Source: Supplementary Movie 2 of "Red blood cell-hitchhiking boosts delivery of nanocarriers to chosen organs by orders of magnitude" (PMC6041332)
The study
The authors adsorb drug nanocarriers onto red blood cells (RBCs) outside the body, inject them into blood vessels and test where the nanocarriers go, in mice, pigs and ex vivo human lungs.

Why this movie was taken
It is an in vitro model of macrophages that reside inside lung blood vessels. Activated mouse peritoneal macrophages (thioglycollate-elicited) were left to adhere inside a glass/PDMS microfluidic channel at 37 °C. A suspension of RBCs carrying adsorbed nanogels was then flowed through at 2 dyn/cm2. Macrophages are seen in brightfield; red is rhodamine on the nanogels. The methods also mention an Alexa 488 (green) RBC label, but no green is evident in the two frames checked. Single panel. This is a replicate of Movie 1 under identical conditions; no free-nanogel control is described for this file. Acquisition lasted about 10-15 min according to the methods; frame interval and scale are not given, and no clock or scale bar is seen.

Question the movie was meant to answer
How do the macrophages, RBCs and nanogels behave towards one another under flow, and where is the nanogel signal over time?

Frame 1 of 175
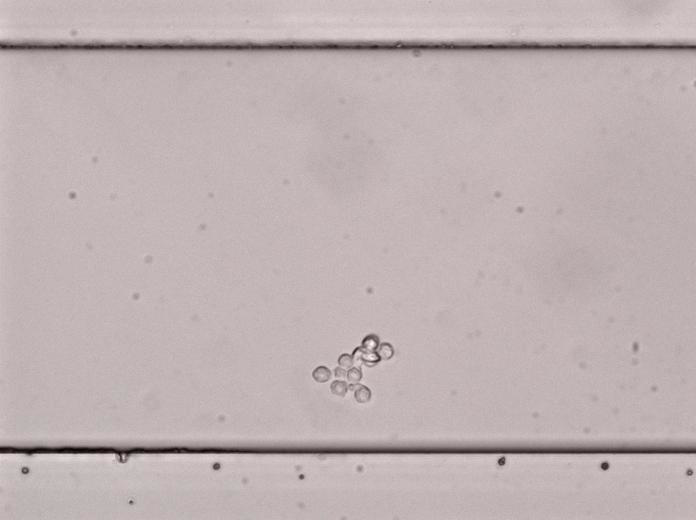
About ten activated mouse macrophages cling as a small island to the channel floor, standing in for macrophages that live inside lung vessels and sample passing blood. In the body, such cells hold on to the vessel wall through integrins while scavenger, Fc and complement receptors catch particles for engulfment. RBCs normally slip past, partly because their surface CD47 engages SIRPα on the macrophage and restrains phagocytosis. A nanogel riding on an RBC tests that arrangement: a macrophage could ignore the pair, seize the whole RBC, or strip off the nanogel and let its carrier go. Flow matters because shear shortens each contact and pulls on any bond that forms, so transfer would require the macrophage to grip the nanogel more strongly than the RBC does.

At this point the system is at baseline. The macrophages are mostly rounded, with no obvious spread lamellae, so they are probably attached but little flattened; a few at one end overlap or sit higher, perhaps stacked on neighbours. No RBCs are recognisable in the channel and no rhodamine signal lies on the cells, so nanogel delivery has not visibly begun. Any rhodamine that later appears on this island can therefore be read against a clean start.

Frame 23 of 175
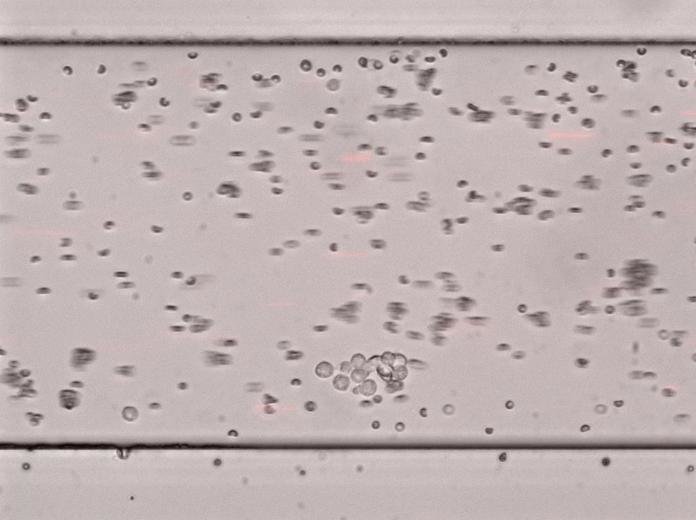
RBCs have now reached the macrophages, and the test of contact under flow begins. The first RBC streak appears at frame 5, and streaks fill the channel by frames 8 to 10. At frame 11 most RBCs across the field become short smears or nearly sharp together. So sudden a change probably means that the flow slowed, although RBCs settling into slower fluid near the floor may add to it. Some RBCs travel in clumps; adsorbed particles can make RBCs stick together, but this movie cannot show the cause here.

Rhodamine arrives as brief moving streaks, so nanogel is in transit. In a companion replicate, rhodamine lies downstream of slowly moving RBC clusters by about half their step between frames, which suggests that the two channels are captured in turn. A streak beside RBCs therefore need not be free nanogel, and one lying over an RBC need not belong to it.

The macrophage island holds. Its raised end swings downstream between frames 3 and 4, before any RBC is in view, so flow rather than RBC contact probably moved those loosely anchored cells. A few dark RBC-like cells touch the island's edge, but no lasting rhodamine sits on it: contact has begun, transfer is not yet evident.

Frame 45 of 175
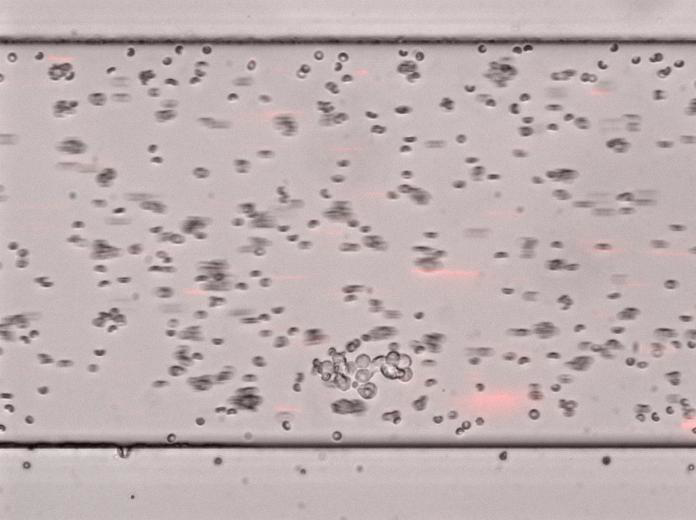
The macrophage island is now being loaded with passing RBCs, and some of that load stays. More RBCs fill the channel than before, and clumps sweep against the island around frames 30 and 41. At frame 35 several dark, ring-like RBC-sized bodies land on the upstream end. From frame 36 an upright, irregular body stands wedged between two macrophages there and is still present now, while the macrophage beneath it looks elongated. The new body is probably a stack of deformed RBCs, though a newly arrived macrophage cannot be excluded. Other dark cells around it come and go. Macrophage receptors or nanogels bridging the two cells could hold RBCs, but the island also obstructs flow and could trap them mechanically. CD47 would mainly restrain engulfment, not this initial sticking, and no RBC is visibly engulfed.

The nanogel signal still travels mostly as streaks. Faint spots on the downstream end at frames 37 and 38 do not persist, and the broad bright patch near the island now is passing material. RBC retention is therefore visible before any stable nanogel transfer. Apart from the elongated cell, the macrophages stay anchored and rounded.

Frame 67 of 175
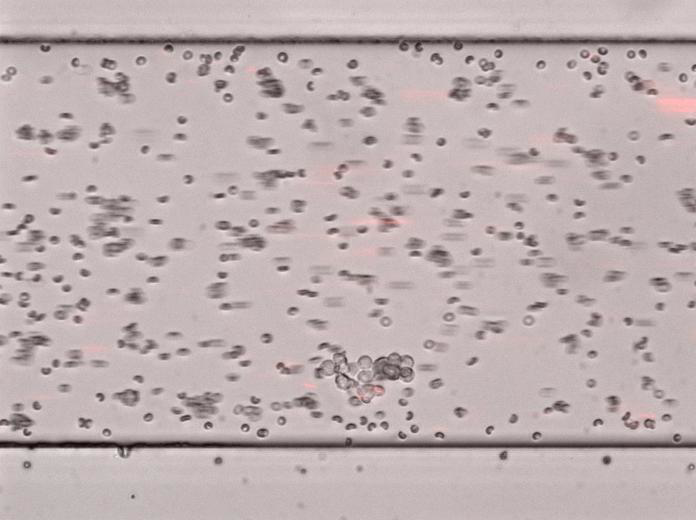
The macrophage island now holds nanogel: this is the first rhodamine that stays. At frame 51 a rhodamine streak ends at the protruding macrophage, where a small RBC-sized body has newly attached. A dark RBC clump covers the spot at 52, and when it clears at 53 rhodamine dots the macrophage's margin. The signal then holds steady through clumps at frames 54 and 63. This order fits nanogel being gripped while shear pulls most RBCs away, probably through scavenger or other particle receptors. A free nanogel aggregate delivered alongside the RBCs would look similar.

Much of the signal need not have left its carrier. From about frame 54 the strongest rhodamine lies on a second small body on the macrophage's flank, about half a macrophage wide like the passing RBCs, and only weaker signal marks the macrophage's own edge. Nothing here separates surface binding from engulfment.

RBC attachment is mixed. The loose dark cells at the upstream end at frame 45 have mostly cleared by 52, but the upright body wedged there since frame 36 stays. A new clump now covers the downstream end and may be passing. Most macrophages remain without rhodamine, so capture is local, perhaps because the protruding cell meets more clumps.

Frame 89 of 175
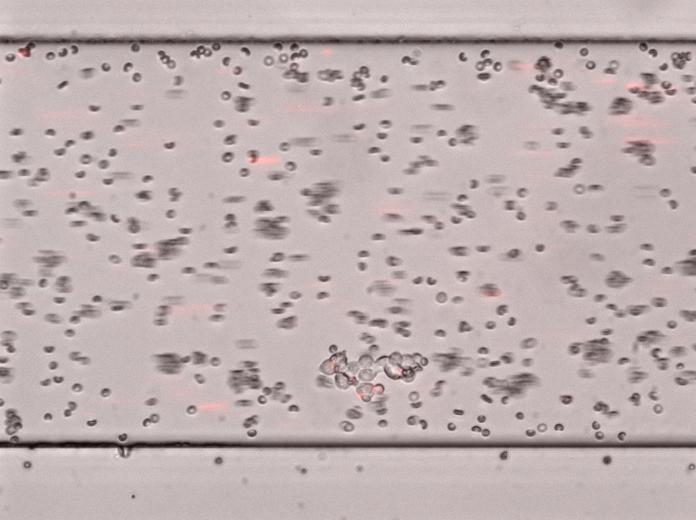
The macrophage island is now accumulating nanogel at more than one site, while most RBCs keep moving on and a few are held. The protruding site has kept its rhodamine through every passing clump since frame 67, so this bond outlasts repeated shear and collisions. The RBC clump over the downstream end was passing: it has thinned by frame 70, when faint rhodamine first marks a macrophage there, and that signal is still present now. This repeats the earlier sequence of RBC contact, RBC departure and nanogel left behind, which strengthens the case for transfer, although free nanogel could still contribute. Rhodamine also appears at the upstream end at frame 89, beside the wedged body, too recently to call retained.

Several macrophages therefore seem able to capture nanogel, probably through multiple receptor contacts that outcompete its adsorption to the RBC. Some RBCs are probably captured too. From about frame 73 small dark bodies lodge at the downstream tip, and by 83 they form a bent, pointed cluster that stays put, as RBCs stretched by shear might. They carry little obvious rhodamine, so a nanogel bridge is not shown. No RBC engulfment is evident; whether the nanogel is internalised cannot be told.

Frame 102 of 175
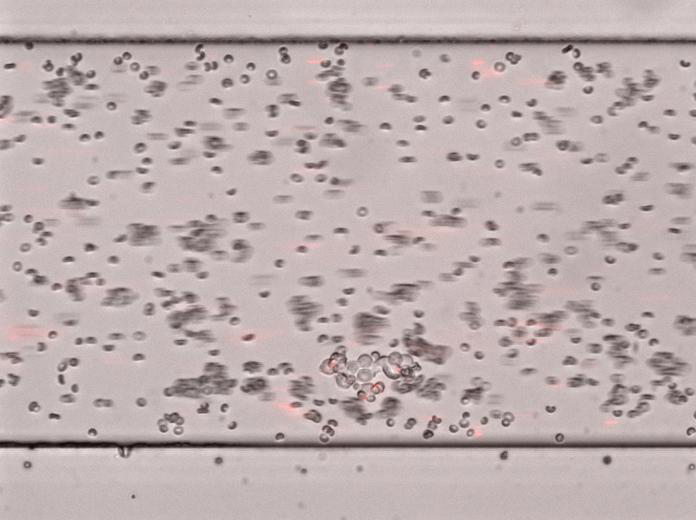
The macrophage island keeps its nanogel at both ends and on the protruding site, so nanogel is now retained at three places. The rhodamine that was too recent to judge at the upstream end at frame 89 persists after an RBC clump crosses it at 90. The wedged body there looks rounder and bulkier from 91, so that clump probably left RBCs behind. RBC clumps keep sweeping past. One darkens the middle macrophages around frame 100 and is gone by now without leaving clear rhodamine, so contact alone does not guarantee transfer. Capture probably also depends on the nanogel load of the RBCs and on how receptive each macrophage is.

The protruding site appears to catch an RBC that does not leave. An RBC-sized, dark-rimmed body lies over the pale macrophage at frame 95, and one is still there from 96 to 99 with the strongest rhodamine beside it. By 101 and 102 a similar body overlaps the flank body. This is probably one RBC rolling across the macrophage while still tethered, although identity between frames is inferred. Some of the signal here may therefore sit on held carriers rather than on the macrophage. The island stays anchored, with no visible engulfment.

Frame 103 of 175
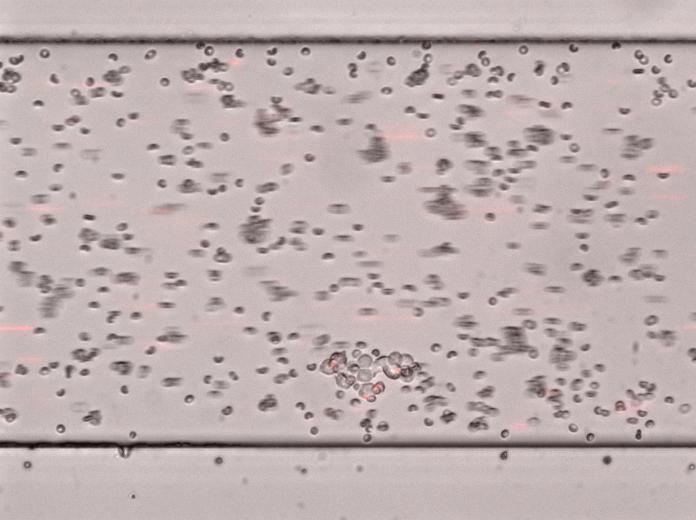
The island's nanogel holds while its free-moving RBC neighbours turn over within a single frame. Rhodamine stays at both ends and on the protruding site, although the passing RBCs are an almost entirely new set and the large clumps beside the island have gone. The bonds holding nanogel here therefore last longer than most RBC contacts.

The protruding site separates brief from lasting contact. The pale, rounded macrophage is fully visible, with RBC-sized bodies at its tip and flank; rhodamine lies mainly on the flank bodies and along the macrophage's lower edge. A dark RBC that lay against that edge at frame 102 is gone, consistent with reversible attachment. The two overlapping bodies at the flank and the one at the tip stay. The rhodamine-bearing bodies may be RBCs tethered through their nanogels, so this site could hold carrier and cargo together rather than only nanogel already stripped off. No engulfment is visible.

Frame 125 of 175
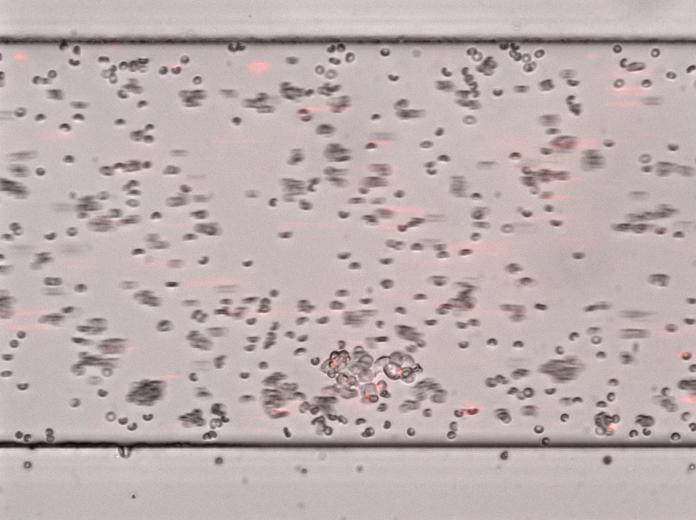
The upstream end of the macrophage island is still gaining nanogel, while the other sites mostly hold theirs. Rhodamine there has nearly doubled since the late nineties, rising gradually through many RBC contacts. Several small, dark-rimmed, RBC-like bodies also gather among that rhodamine, forming a crown on the bulky body by about frame 115 that is still there now. Upstream cells meet arriving carriers first, so they may keep both cargo and RBCs, possibly bridged by nanogel, although rounded macrophages overlapping them make identity uncertain.

A large RBC clump covers this end and the adjoining middle macrophages around frame 107 and is gone by frame 110. The middle macrophages are again pale and unlabelled at frames 114 and 121, another contact without visible transfer. Uptake sites therefore remain patchy, perhaps because the outer cells meet more carriers or differ in receptors.

On the protruding site, rhodamine on the flank body falls by about a third as a second RBC-like body settles against it by frame 105, so that signal may have shifted, been partly hidden or been partly lost. Retained signal may combine transferred nanogel with nanogel still on held carriers. No engulfment is visible, and the island stays anchored.

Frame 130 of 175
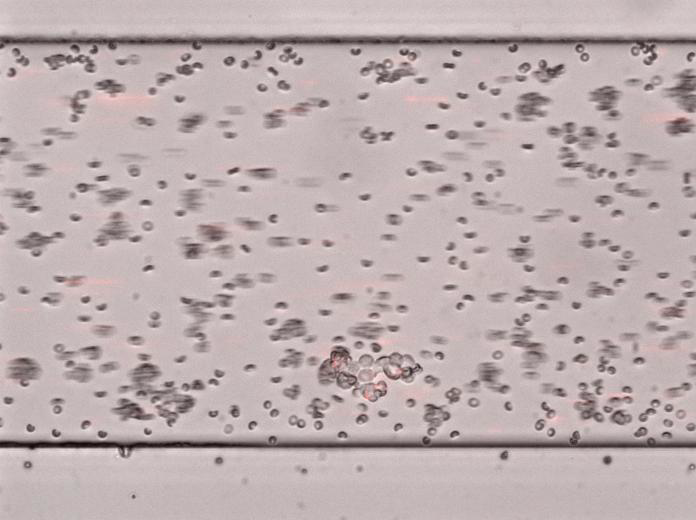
The macrophage island is in a holding phase: its nanogel bonds survive while the RBCs around it are replaced from one frame to the next. Rhodamine persists on both ends and on the protruding site, dipping and recovering (stronger at frame 127, fainter at 128) with no lasting gain. The middle macrophages stay pale and unlabelled. A blurred RBC clump now overlies one end, too recently to call it bound. Neither RBC engulfment nor macrophage spreading is visible.

The plateau does not mean supply has run out, since rhodamine streaks still pass. Capture may be limited by how rarely a well-loaded RBC touches a receptive macrophage, or by local receptor occupancy; this movie cannot separate these. A large, bright rhodamine patch crosses downstream of the island at frame 128 and is gone by 129. No RBC clump of matching size lies under it, but because the rhodamine is probably captured after the brightfield, its carrier could appear well upstream. It may be a nanogel aggregate or a heavily loaded RBC clump, so delivery of some nanogel without a carrier is possible but not shown.

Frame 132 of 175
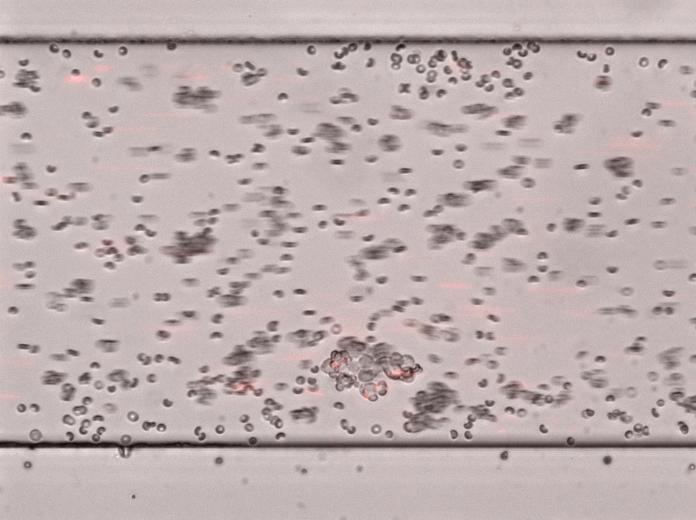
The macrophages keep their nanogel while RBC traffic over them turns over again. The clump overlying one end at frame 130 is gone by 131, so it was passing. Another now covers the middle macrophages and one flank of the island, too recently to call it bound. Rhodamine remains on both ends and the protruding site. It looks about twice as strong along the lower edge of the downstream end at frame 132, but that could be fresh nanogel, signal on an overlying RBC or ordinary fluctuation, and only persistence would show capture.

Nanogel is still arriving, but how it travels remains open. At frame 132 rhodamine lies within an RBC clump close to the island and in a looser group farther away, while two bright streaks at 131 have no RBCs beneath them. With the two channels probably captured in turn, neither overlap nor its absence shows what a moving nanogel is riding on. Only cells that stay still can be matched with their signal, which makes the small bodies held on the island the better evidence for carriers keeping cargo. No engulfment is visible.

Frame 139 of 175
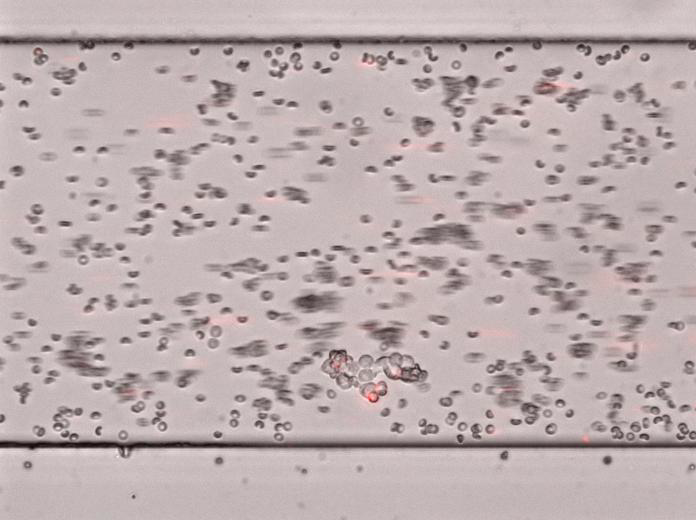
The protruding site on the macrophage island gains nanogel in one step, so the plateau I described at frame 130 no longer holds there. At frame 133 a dark, elongated RBC-like body touches the site's tip while a clump lies over the neighbouring macrophages. By 134 both have moved off, and rhodamine is about two and a half times stronger across the site and nearly four times stronger at its tip, where it stays through frame 139. The two ends do not brighten with it, which argues against a general change in exposure. Nanogel already held there may help catch more, or the RBC may have left its cargo behind, but a free aggregate could also have landed.

The brightest signal sits on the small rounded body at the tip, perhaps a tethered RBC that has been there since the site first gained rhodamine, so cargo still on a carrier remains possible.

RBC retention also grows at the downstream tip. From frame 137 a larger cluster of dark RBC-like bodies joins the small pointed one there, and it is still present now with little rhodamine.

The stronger signal along one end at frame 132 faded by 133, so it was not lasting capture. The middle macrophages are uncovered again and still unlabelled. No engulfment is visible.

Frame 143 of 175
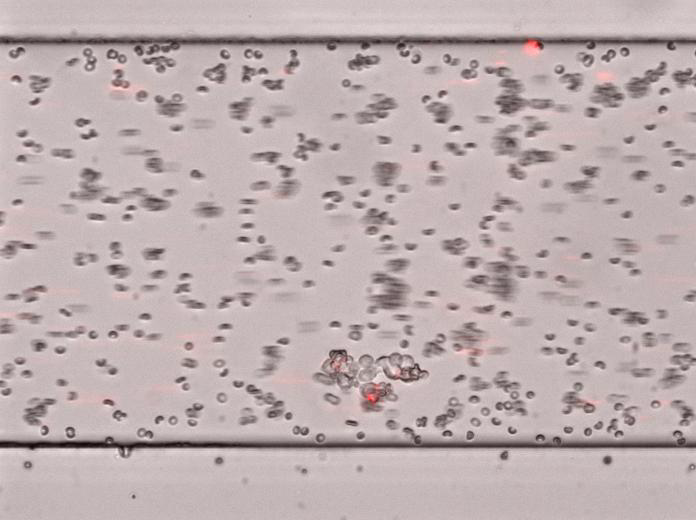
The macrophage island keeps the nanogel it has captured. Rhodamine on the protruding site persists from frame 139 through 142 while RBCs turn over around it, supporting the gain I noted there as more than flicker. Both ends keep their weaker signal, the cluster of RBC-like bodies stays at the downstream tip, and the middle macrophages stay pale and unlabelled. An RBC clump now lies across the protruding site, so its slightly stronger signal cannot yet be called new capture: the clump may carry nanogel of its own.

Nanogel supply continues, and its form is uncertain. A compact, bright rhodamine body, probably the same one in each frame, travels downstream along the far channel wall from frame 140 to now. Its size, wider than one RBC, and its brightness suggest a nanogel aggregate, but its carrier could be drawn upstream of it because the channels are probably captured in turn. For the same reason, rhodamine overlapping two moving RBC clumps at frame 142 cannot be assigned to them. The compact body passes far from the island, but such material remains a possible source of captured signal. No engulfment is visible.

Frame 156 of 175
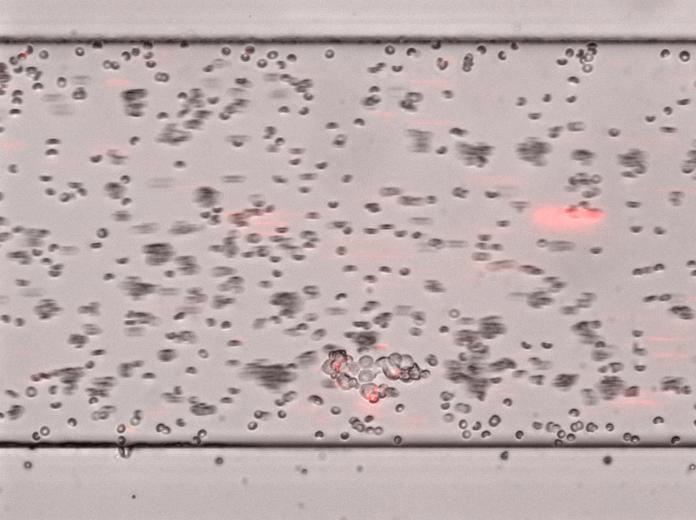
The macrophage island keeps its captured nanogel with at most a small further gain. The RBC clump across the protruding site at frame 143 has gone by 145, and the rhodamine left there settles back to about its earlier strength, so that clump deposited little lasting signal. More RBC clumps press on the site from 148 to 151. Rhodamine there stays roughly a seventh stronger from 148 to now than in the frames before, which may be a little added nanogel but is close to fluctuation. Both ends stay labelled and the middle macrophages stay pale, showing that where nanogel is held remains stable despite repeated contacts.

RBC retention is selective too. A short string of RBCs attached at the upstream end at frame 149 is gone by 152, whereas the RBC-like cluster at the downstream tip, beside rhodamine, is visible throughout. Those cells may be held by nanogel bridges or simply lodged among the macrophages.

Away from the island, a broad, bright rhodamine patch overlaps a small RBC group at frame 156. It is nanogel-rich material in transit, though the probable delay between channels leaves its pairing with those RBCs uncertain. No engulfment is visible.

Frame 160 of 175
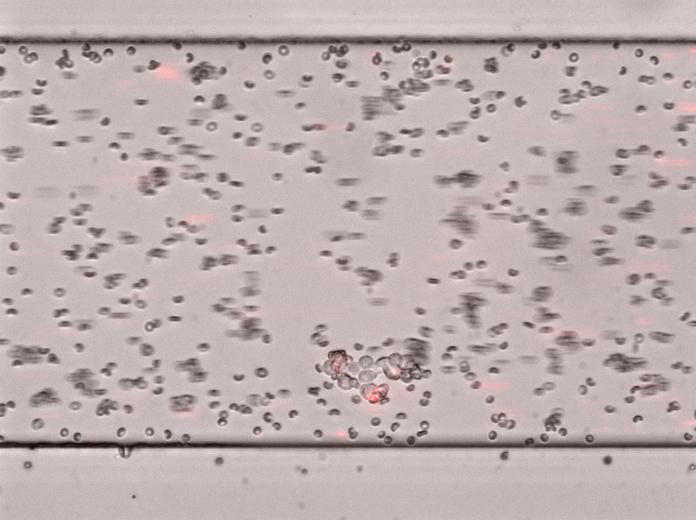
The macrophage island is still holding its nanogel, and its pattern of capture has not visibly changed. Rhodamine stays on both ends and the protruding site while the RBCs around them are replaced from frame to frame, and the middle macrophages remain pale. The slightly stronger signal on the protruding site has settled back by frame 158, so the contacts around 148 to 151 added little that lasted. An RBC group passes beside the site at 159 without a clear change at 160. The RBC clump now against one end is too recent to call bound.

At frame 159 a slow, nearly sharp cluster of RBCs downstream of the island has rhodamine among its cells. Slow cells should show less mismatch between the two channels, so this modestly supports RBCs still carrying nanogel well after flow began. If so, release probably needs a competing grip, such as macrophage receptors, rather than flow alone. Nanogel need not be what binds the cluster: in other work, lysozyme-dextran nanogels adsorbed to mouse RBCs did not agglutinate them (PMC5785499). No engulfment is visible.

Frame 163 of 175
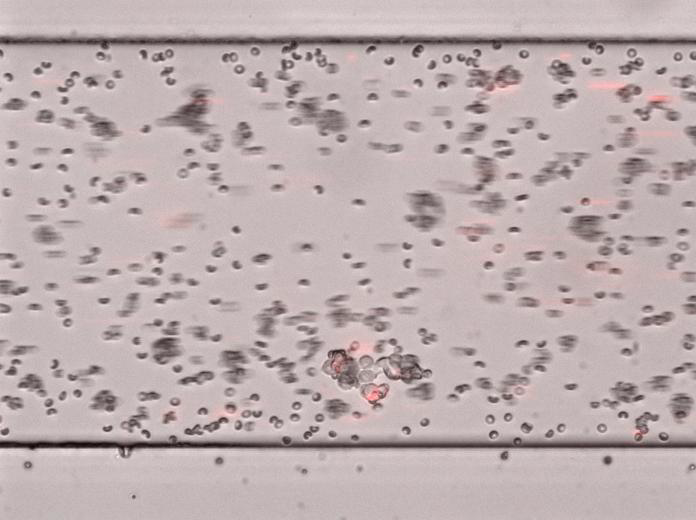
The macrophage island keeps its nanogel through another round of RBC turnover, with no lasting gain visible. The clump against one end at frame 160 has gone by 161, so it was passing. Rhodamine on the protruding site drifts slightly down from 160 to now, within its usual fluctuation. The middle macrophages are uncovered and unlabelled through frame 162.

At frame 163 RBC groups crowd both ends, and a diffuse rhodamine patch lies beside the middle macrophages. It was absent one frame earlier, so it is probably nanogel passing with these RBCs or as an aggregate, and only persistence would show transfer.

Nanogel still arrives late in the movie, so the patchy capture is unlikely to reflect exhausted supply. Rhodamine overlaps RBC clusters near both channel walls at 163, and a few single RBCs appear faintly tinted. That fits carrier-borne delivery, but these cells are moving and the channels are probably captured in turn, so the overlap is not strong evidence. No engulfment is visible.

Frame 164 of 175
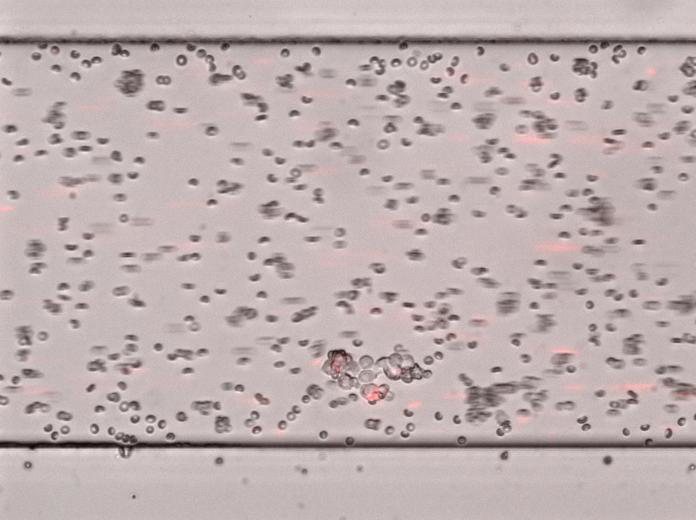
The macrophage island holds on to its nanogel while almost all the RBCs around it are replaced. The diffuse rhodamine beside the middle macrophages at frame 163 is gone, so it was passing material, and those cells stay pale and unlabelled. Rhodamine persists at both ends and on the protruding site without a clear gain.

RBC contact is again mostly brief, but not entirely. The group crowding the downstream end has thinned, uncovering pale macrophages with faint rhodamine, while the small, dark RBC-like bodies at that end's tip keep their positions, most of them since about frame 139. Those are probably tethered or lodged there, and they carry no obvious rhodamine, so a nanogel bridge is not shown.

A large RBC clump just downstream has little rhodamine over it, although streaks pass nearby. Clumps may vary in nanogel load, so that not every contact offers a macrophage much cargo, but the probable delay between channels means this clump's own signal could be one of those streaks. No engulfment is visible.

